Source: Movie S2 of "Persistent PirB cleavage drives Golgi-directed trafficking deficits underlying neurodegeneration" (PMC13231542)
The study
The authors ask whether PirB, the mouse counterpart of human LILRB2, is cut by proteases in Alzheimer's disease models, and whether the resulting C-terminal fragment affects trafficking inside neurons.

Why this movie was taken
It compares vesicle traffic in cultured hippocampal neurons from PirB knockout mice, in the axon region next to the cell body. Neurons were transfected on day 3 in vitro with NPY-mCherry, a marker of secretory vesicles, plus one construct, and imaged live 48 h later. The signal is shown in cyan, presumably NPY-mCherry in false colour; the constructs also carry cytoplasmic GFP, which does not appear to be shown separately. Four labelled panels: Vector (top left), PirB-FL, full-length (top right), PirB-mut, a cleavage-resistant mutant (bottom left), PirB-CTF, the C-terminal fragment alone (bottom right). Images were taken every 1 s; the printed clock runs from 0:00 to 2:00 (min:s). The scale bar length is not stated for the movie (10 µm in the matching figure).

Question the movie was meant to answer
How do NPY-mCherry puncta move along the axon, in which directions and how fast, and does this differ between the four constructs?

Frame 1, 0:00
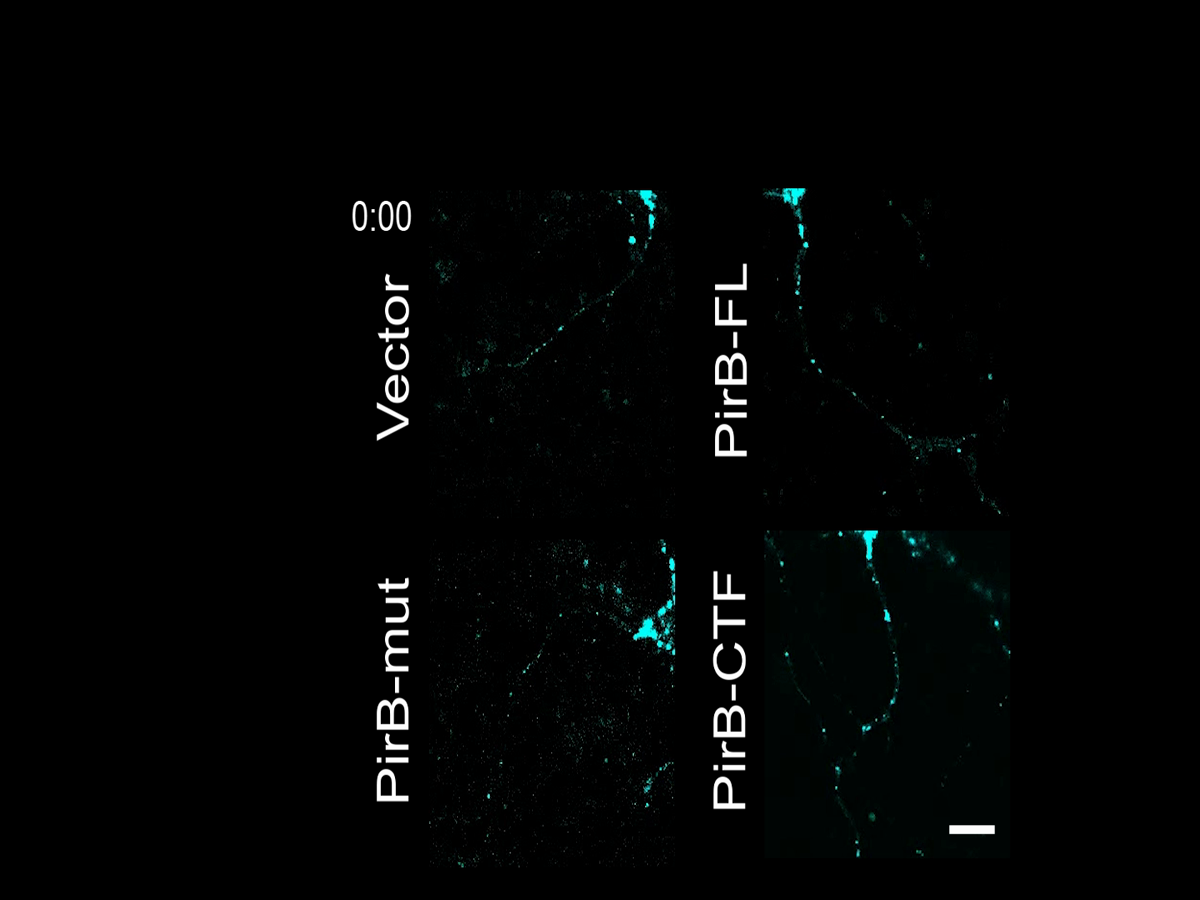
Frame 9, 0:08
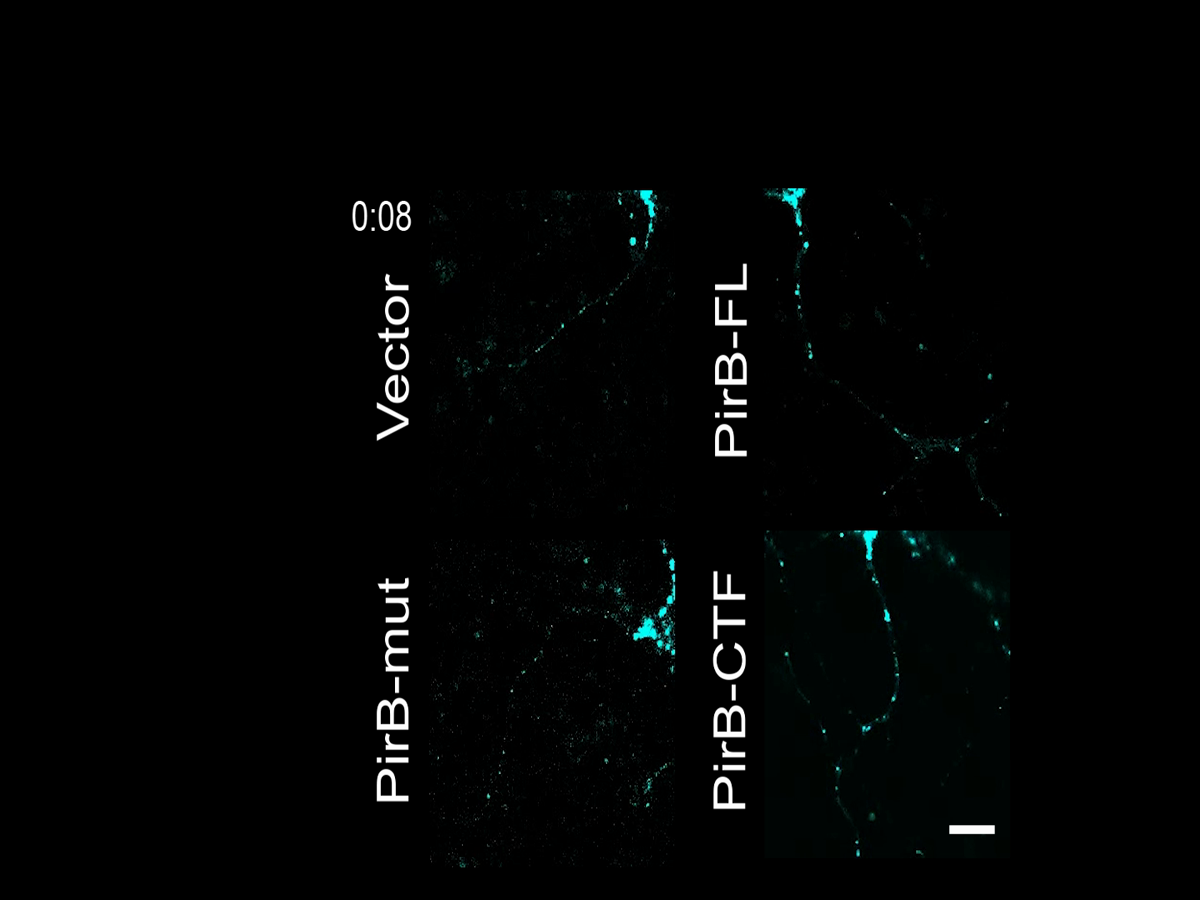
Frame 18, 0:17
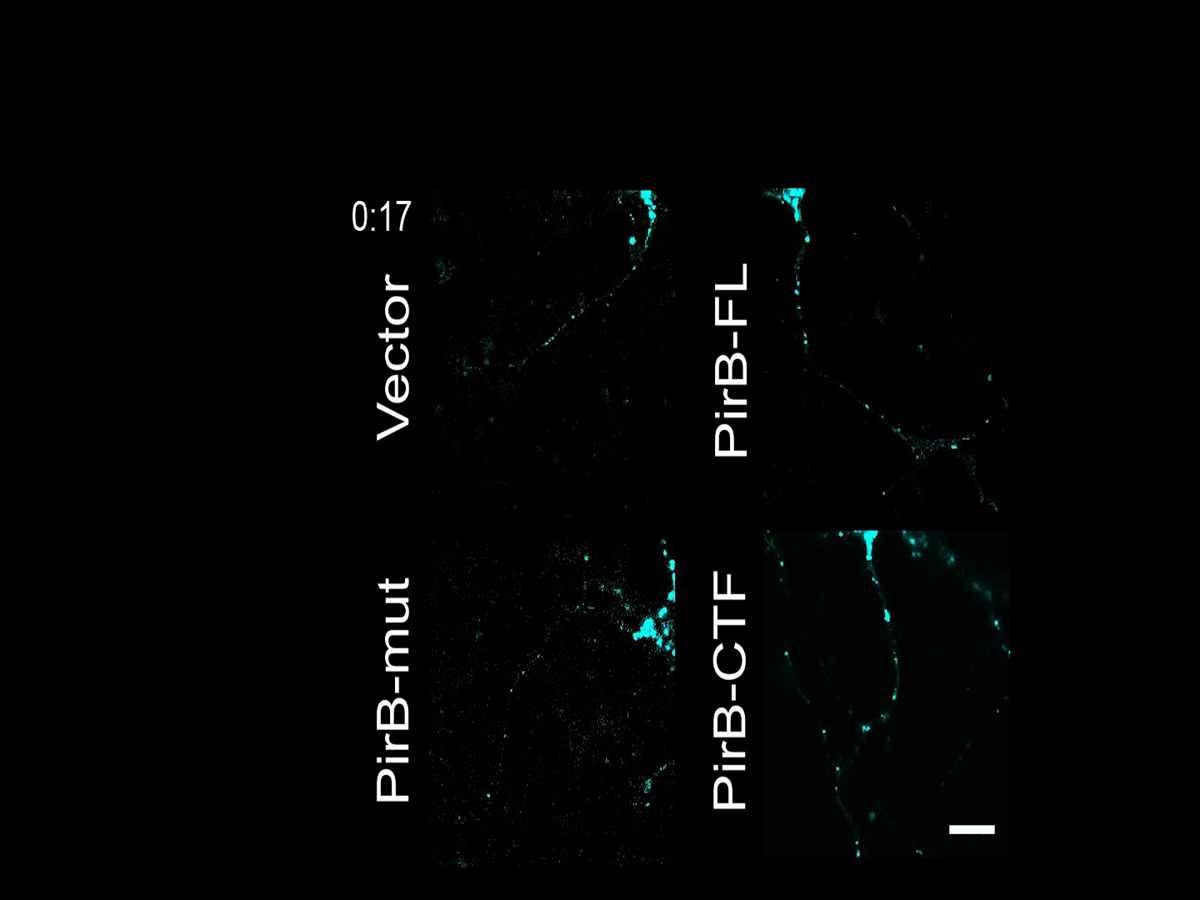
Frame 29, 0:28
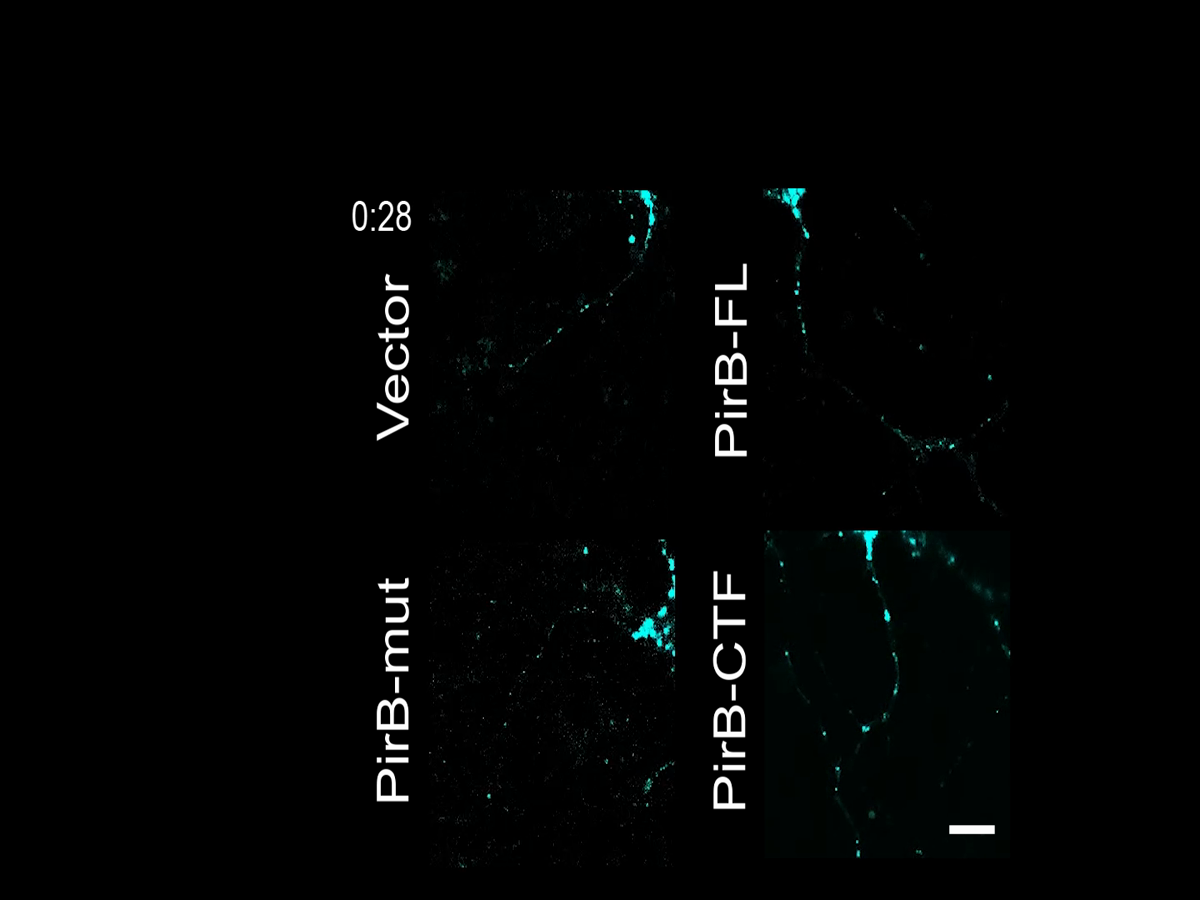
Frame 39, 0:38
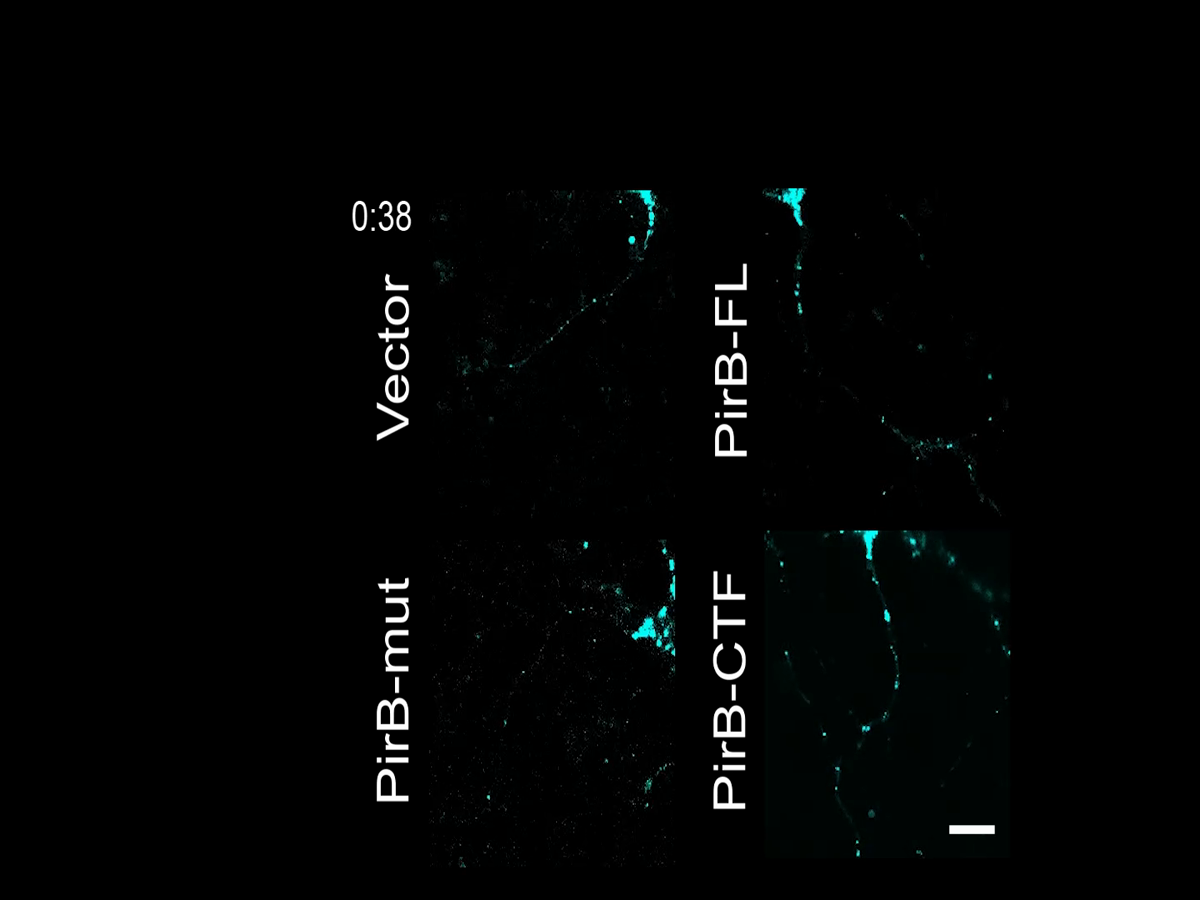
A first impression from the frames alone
Fragment neuron: inward traffic persists while sustained outward runs are missing. Seen: the PirB-CTF clumps near the soma and at the bend hold for 2 min, and weaker vesicles move inward at ordinary speeds. Only short, faint outward excursions appear. The vector, PirB-FL and PirB-mut axons each show at least one sustained outward run at roughly 0.8-2 µm/s if the bar is 10 µm. Known: dense-core vesicles leave the soma mainly on KIF1A and return on dynein. Inference: the fragment may affect outward loading or kinesin engagement rather than motility in general, a narrower defect than blocked trafficking. One cell, bright static clumps and higher background could hide faint outward vesicles.

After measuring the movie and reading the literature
Fragment neuron: long outward vesicle trips not detected
In the one neuron shown making only the cut piece of PirB, cargo vesicles still travel toward the cell body but no long trip away from it can be detected, a difference the source paper already measured and plotted in many neurons.

What speaks against the finding comes first. The CTF panel is dimmer and less noisy than the others. If its outward vesicles were as faint relative to its inward ones as elsewhere, they would show at about 6-9 grey levels, and synthetic runs of 6-8 levels were found in at most 4 of 6 trials. The second CTF axon, in Movie S4, holds one faint outward candidate above chance (7.3 against a null maximum of 6.2). Inward path in the S2 CTF axon was also only about one third to two fifths of the other panels.

Secretory vesicles leave the cell body along the axon and many later return. After removing 19 repeated images and correcting an apparent stretch, I traced one axon per construct. Three of three other axons (Vector, PirB-FL, PirB-mut) show long outward runs. The one CTF axon shows inward tracks, fixed clumps, and brief outward moves, the clearest stopping after about 5 um. Searches for straight outward runs of 12 and 24 um exceeded chance in those three axons and not in the CTF axon. Inward CTF movement exceeded chance at 6 um, narrowly at 12 um and not at 24 um. The first reader's description is therefore confirmed for this panel, for vesicles bright enough to see; 'persists' is shown, 'normal amount' is not. In S4 the pattern is better described as few outward runs than none.

The source paper already reports this. It states that anterograde proportion falls while retrograde proportion and rate stay unchanged, citing this movie. Fig. 3e shows the same axons, Fig. 3f plots about 3% against 11% in 12 neurons per group, and Fig. 5d repeats it with partial GAT rescue.

The cause is untested in these movies. A defect narrower than blocked trafficking is what the paper plots. Poor kinesin engagement was not measured, and unchanged anterograde rate gives it no positive support. Reduced supply from the Golgi fits better: CTF slows cargo exit in HEK cells, binds GGA3, and neurons lacking Vti1a/b, which hold cargo in the Golgi, send about 40% fewer NPY vesicles into the axon at no different speed. Less kinesin on mitochondria gives the same directional pattern in tau neurons, so the motor idea stays open.

Photobleaching the proximal axon and counting entries from both sides would separate supply from motor engagement and test whether inward flux exceeds outward. The observation itself is not new, so I score it low.

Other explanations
1. Poor kinesin engagement on vesicles already made (first reader's inference). About 0.15. For: the effect is direction-specific and the clearest CTF outward run stops after about 5 um (1 run); reduced kinesin association gives the same pattern for mitochondria in P301L tau cells. Against: anterograde rate not significantly changed. No motor was measured here, and no such experiment was found.

2. Display or detection artefact. About 0.1 for the population data, about 0.3 for the S2 panel alone. For: expected outward brightness of 6-9 grey levels is mostly below reliable recovery; 1.5% of CTF kymograph pixels are saturated. Against: faint inward tracks are visible, and the paper's own kymograph of the axon also lacks long outward tracks, although it may share the same detection limit.

3. Cell-to-cell chance or a generally slow cell. About 0.1 for the population. For: one axon, with inward path also lower. Against: n = 12 and 13-17 neurons in the paper.

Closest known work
PMC13231542 (source; passages opened): same movie, same observation, quantified; attributes it to Golgi/GGA3.

PMC6109172 (Vti1a/b; passages opened): nearest independent result. Same reporter, DIV5, about 40% fewer NPY-mCherry puncta entering the axon at no different speed, with cargo held in the Golgi. Differs: SNARE double knockout; no retrograde axonal flux in the passages read.

PMC9561864 (passages opened): anterograde lower, retrograde unchanged, less kinesin on the cargo; mitochondria with P301L tau, not NPY vesicles.

PMC4736975 (passages opened): Abeta models reduce BDNF vesicle transport in both directions.

PMC12772503 and PMC5132087 (search abstracts only): motors and adaptors of dense-core vesicles.

Left as new: nothing in the observation; only the untested flux-imbalance idea and the untested motor idea.

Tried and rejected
Running-median direction filter at threshold 2.0: shuffled data gave about as many or a large share of the real detections, so its path lengths are not used. First filter: needed 40 grey levels for good recovery, so its zero is not taken as proof. My earlier statement that 8-16 grey levels are recovered rested on one injected line per speed; six placements show 8 levels recovered in only 1 of 6 (12 um) or 4 of 6 (24 um). S4 as a clean repeat: dropped after checks. S4 injection counts in a check are not a sensitivity test at 12 um, because the untouched axon already exceeded that null. Repeated frames: they affect all panels alike. Wrong orientation: the soma is visible in S2 and Fig. 3e labels proximal and distal. S5 Abeta axon: not evidence for selective outward loss.

